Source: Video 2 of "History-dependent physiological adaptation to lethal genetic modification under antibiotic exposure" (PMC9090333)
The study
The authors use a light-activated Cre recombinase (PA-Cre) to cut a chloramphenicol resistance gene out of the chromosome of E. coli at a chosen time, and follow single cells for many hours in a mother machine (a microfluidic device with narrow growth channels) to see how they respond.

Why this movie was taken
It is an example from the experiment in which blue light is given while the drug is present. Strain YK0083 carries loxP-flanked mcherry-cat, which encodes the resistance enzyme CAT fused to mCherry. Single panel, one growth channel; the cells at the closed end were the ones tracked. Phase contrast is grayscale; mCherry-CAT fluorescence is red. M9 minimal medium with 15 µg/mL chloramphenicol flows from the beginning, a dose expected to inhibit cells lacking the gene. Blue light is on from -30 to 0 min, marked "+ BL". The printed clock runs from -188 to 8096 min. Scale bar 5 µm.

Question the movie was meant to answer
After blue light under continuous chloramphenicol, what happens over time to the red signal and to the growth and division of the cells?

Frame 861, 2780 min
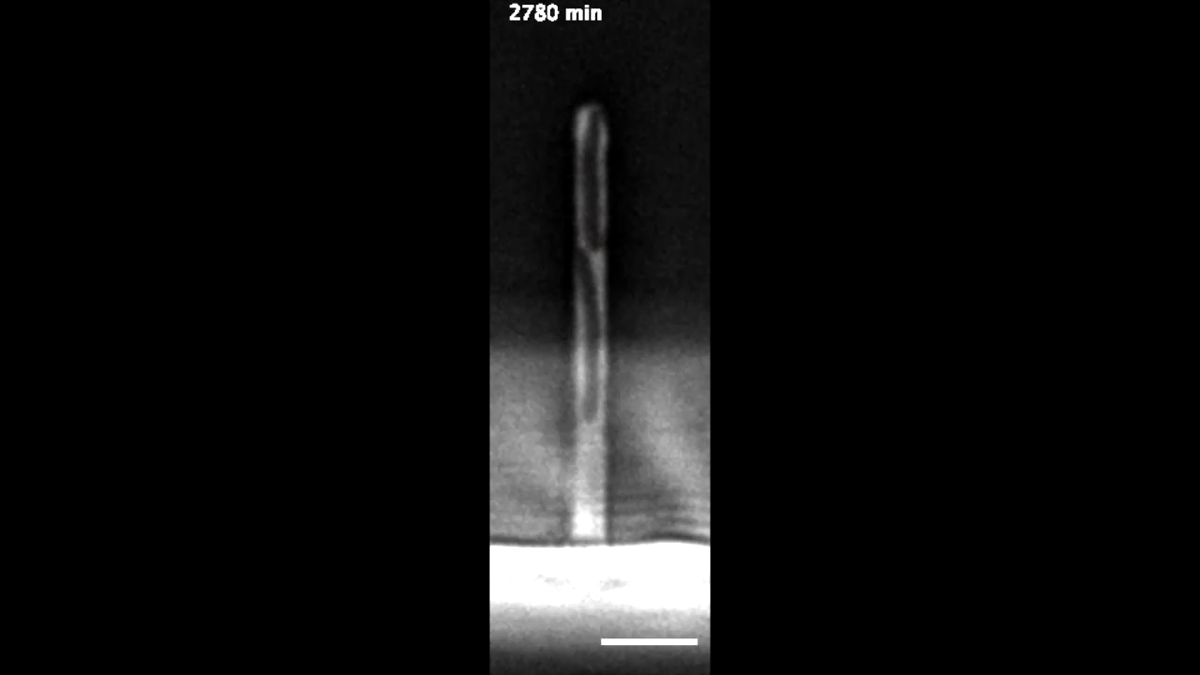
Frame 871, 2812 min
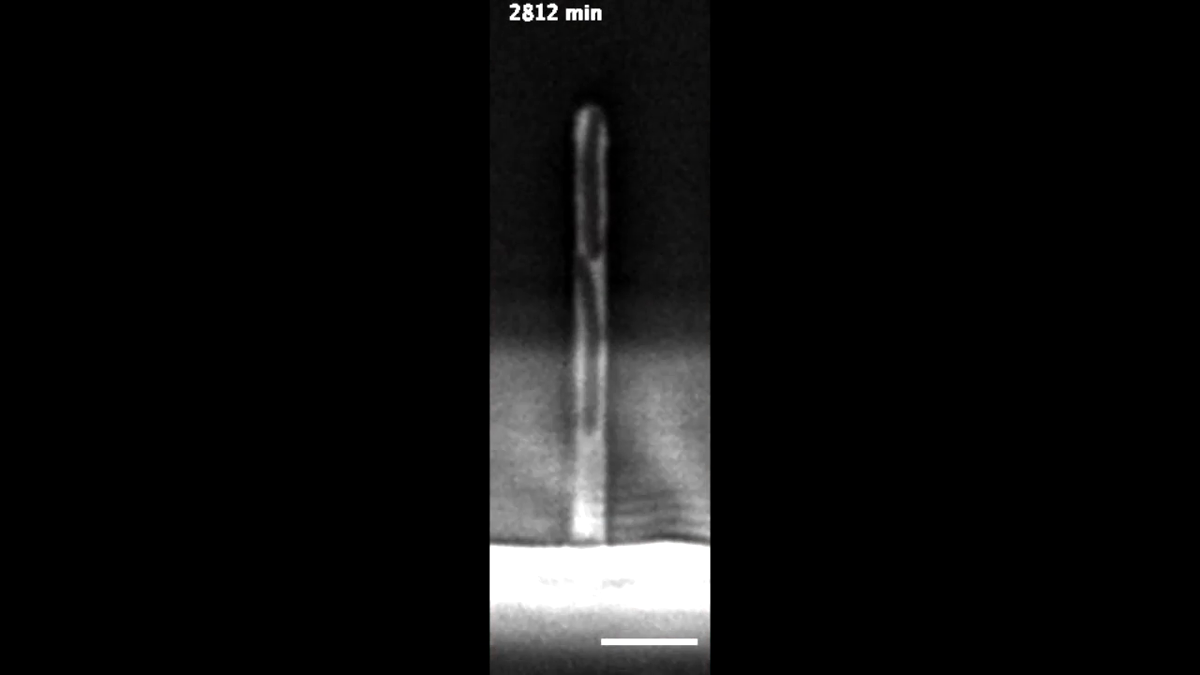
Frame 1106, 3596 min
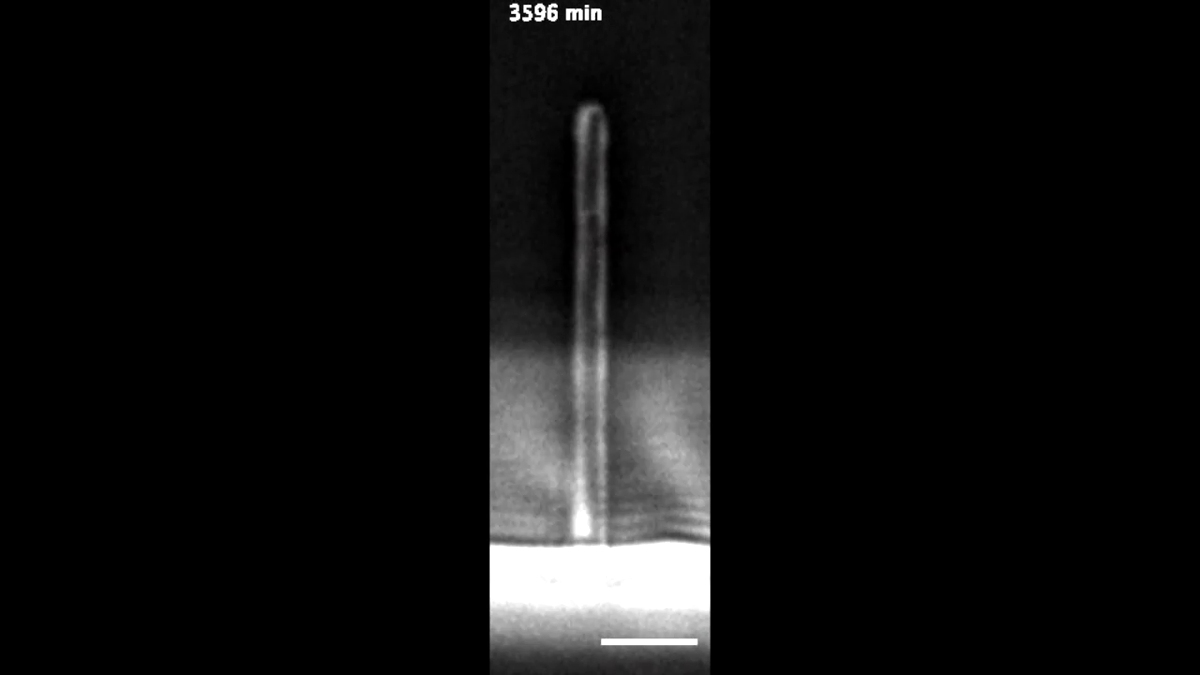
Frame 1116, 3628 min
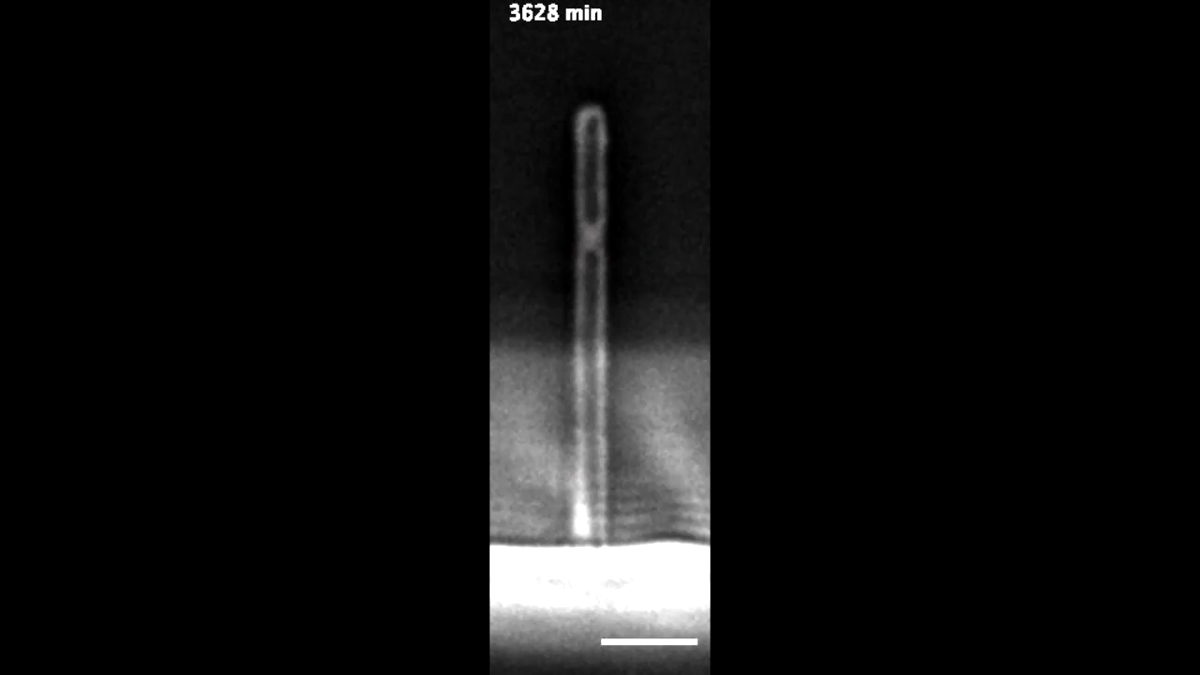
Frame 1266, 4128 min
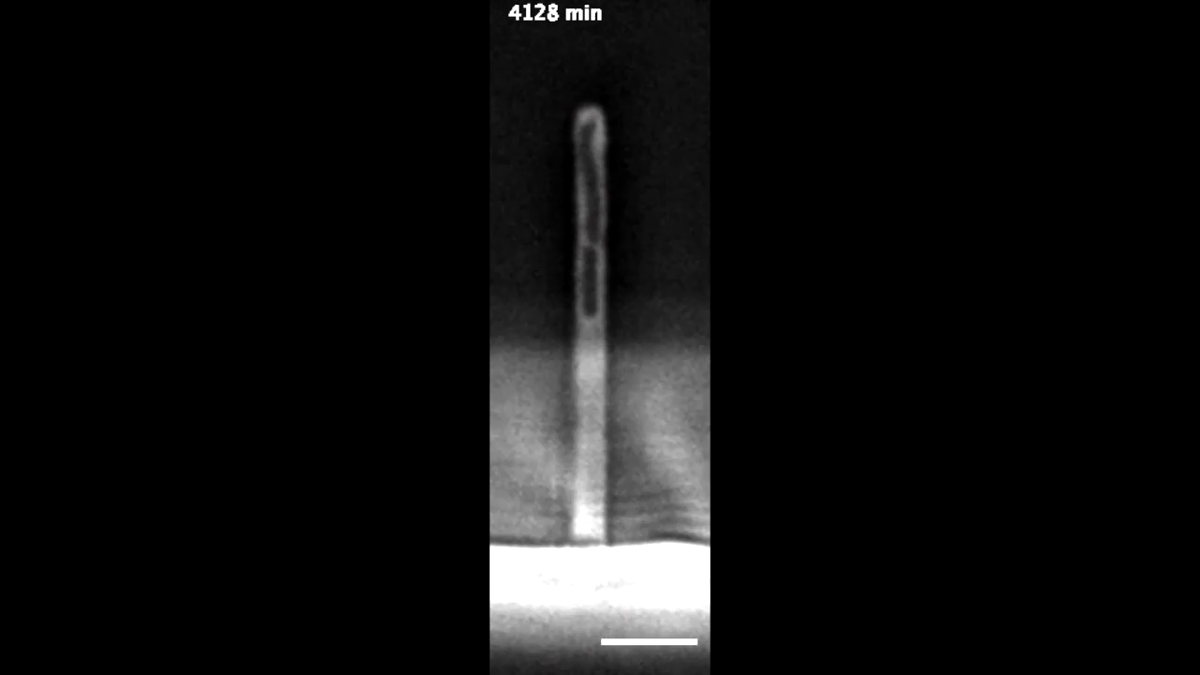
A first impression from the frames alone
The lineage grows for too many generations after recovery for inherited CAT to explain it. Elongation is steady from about 2712-2780 min, and the lineage is still growing at 8096 min. At the doubling time of about 9 h read from column refilling, this is roughly 9-10 doublings. mCherry-CAT is already at background by about 550 min. A stable protein that is not remade would be diluted a further 500- to 1000-fold, yet growth does not decline again and is no slower late than early. Residual CAT could explain the slow decline before 1100 min, and perhaps help cells through the arrest, but it is a poor explanation for the growth plateau. My notes left this open. The growth span is seen; the dilution is inferred. The protected state is remade or inherited by some other route: altered ribosome content, efflux, a mutation, or very weak expression from a surviving gene copy.

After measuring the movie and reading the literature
Growth outlasts the inherited drug-resistance enzyme
In one filmed lineage, bacteria that lost a drug-resistance gene stalled, restarted and doubled about ten more times in the drug, too many for leftover enzyme to be a likely cause, and the source paper already makes this argument.

The first reader proposed that this lineage grows for too many generations after recovery for inherited resistance enzyme to be the reason. Both observation and reading hold for the one lineage filmed, and both are already in the source paper. The movie cannot test the cause: enzyme copies cannot be calibrated, and this channel cannot be sequenced.

I measured growth from how fast the column of cells is pushed towards the channel mouth. After blue light the rate fell from about 0.28 per h to 0.015 per h by 1612-2164 min, rose to 0.05 by 2664-3164 min, dipped to 0.043 at 3664-4164 min, and reached about 0.10 at the end. Integrated from 2164 min this is 9.8-10.8 column doublings. Strips show the long closed-end cell dividing from about 3445 min. There is no lasting second decline. Growth continues in 2 of 2 other restored examples and is absent in 3 of 3 non-restored ones, where frames also show cells staying in place. The method has flaws: it under-reads fast growth by up to half and reads falsely low in late Video 1, so the doubling count is if anything low.

Red reaches background by about 550-600 min. The video is clipped at black and certifies only four to five halvings; the thousandfold dilution is inferred from growth. Faint red after 4500 min stays in fixed bands while cells move through, and Fig 3A shows similar static spots. One red cell near the mouth at 7862 min follows an abrupt rearrangement and leaves; its origin is untraced, but it comes too late to matter.

The best explanation is that leftover enzyme softens the onset of inhibition and the cells then hold a slow-growing adapted state without it. The paper argues exactly this: growth over 30 generations, a billion-fold dilution, no cat gene in five of five non-fluorescent outflow samples, and no mutation in four of those five. Recovery accompanies restored balance between ribosomal large- and small-subunit proteins, which is correlative; a later preprint warns that fluorescent reporters misread abundance under chloramphenicol.

Rivals are weak but not all closed. Cells keeping the enzyme might clear drug for neighbours, as in pneumococci, but deletion 10 h before drug gave 0 of 195 recoveries in a similarly mixed device. A surviving copy or a mutation in this channel cannot be excluded. Efflux was not tested in the text I read. The finding is real, correctly read and not new.

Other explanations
1. Inherited residual CAT alone sustains late growth: about 3%. For: residual CAT helps entry into recovery (Tc = 6 h data). Against: about 10 more doublings here, over 30 generations in the paper, rate level or rising.
2. Surviving gene copy or weak re-expression in this channel: about 5%. For: the display clips low red, and fluorescence can under-report under chloramphenicol. Against: late red is static, not cellular; PCR negative in 5 of 5 non-fluorescent samples. Not excluded here.
3. Resistance mutation in this lineage: about 5%. For: the rate climbs over days. Against: 37% of deleted lineages recover, too frequent for mutation; sequencing and low MIC.
4. Efflux or another induced programme: about 10-15% as a contributor, one form of the non-genetic state. Not tested: a text search for 'efflux' returned no passage.
5. Cross-protection by CAT-positive neighbours: about 5%. For: about 75% of lineages keep CAT; a red cell reaches this channel's mouth. Against: 2 mL/h flow; with a similar majority of CAT-positive cells, deletion 10 h before drug gave 0 of 195 recoveries; halted lineages occur in the same experiment.
6. Replacement of the closed-end lineage by other cells: below 3%. Divisions follow on from the long cell; the one abrupt rearrangement seen, near 7845 min, is too late.

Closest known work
PMC9090333 (source, opened): the same claim with more lineages, more generations and genetic checks. Left as new: only an independent rate measurement on this movie. PMC5189934 (opened, passages): CAT-positive pneumococci let susceptible neighbours grow in chloramphenicol; same drug and enzyme, but by clearing drug from the surroundings. PMC13622061 (preprint, opening read): fluorescence under-reports abundance under chloramphenicol; a caution on dark mCherry and on ribosomal reporters. PMC10953537 (abstract in search only): growth heterogeneity of resistant E. coli in chloramphenicol, no gene removal.

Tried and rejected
Faint late red as re-expressed mCherry-CAT: rejected, bands stay fixed while cells move past. Red cell at 7862 min as a re-expressing lineage member: not favoured, it appears near the open end after a rearrangement and leaves; its origin was not traced. Raw minimum-intensity kymograph could not resolve cells; the normalised one could. Outflow method: reads near 0 in arrested movies and 0.3-0.5 per h in fast growth, but fails in parts of Video 6 and Video 3 left, is too low in late Video 1, and reads about half of the expected rate before light here. Three literature searches on inheritance of resistance after gene loss found no closer paper.

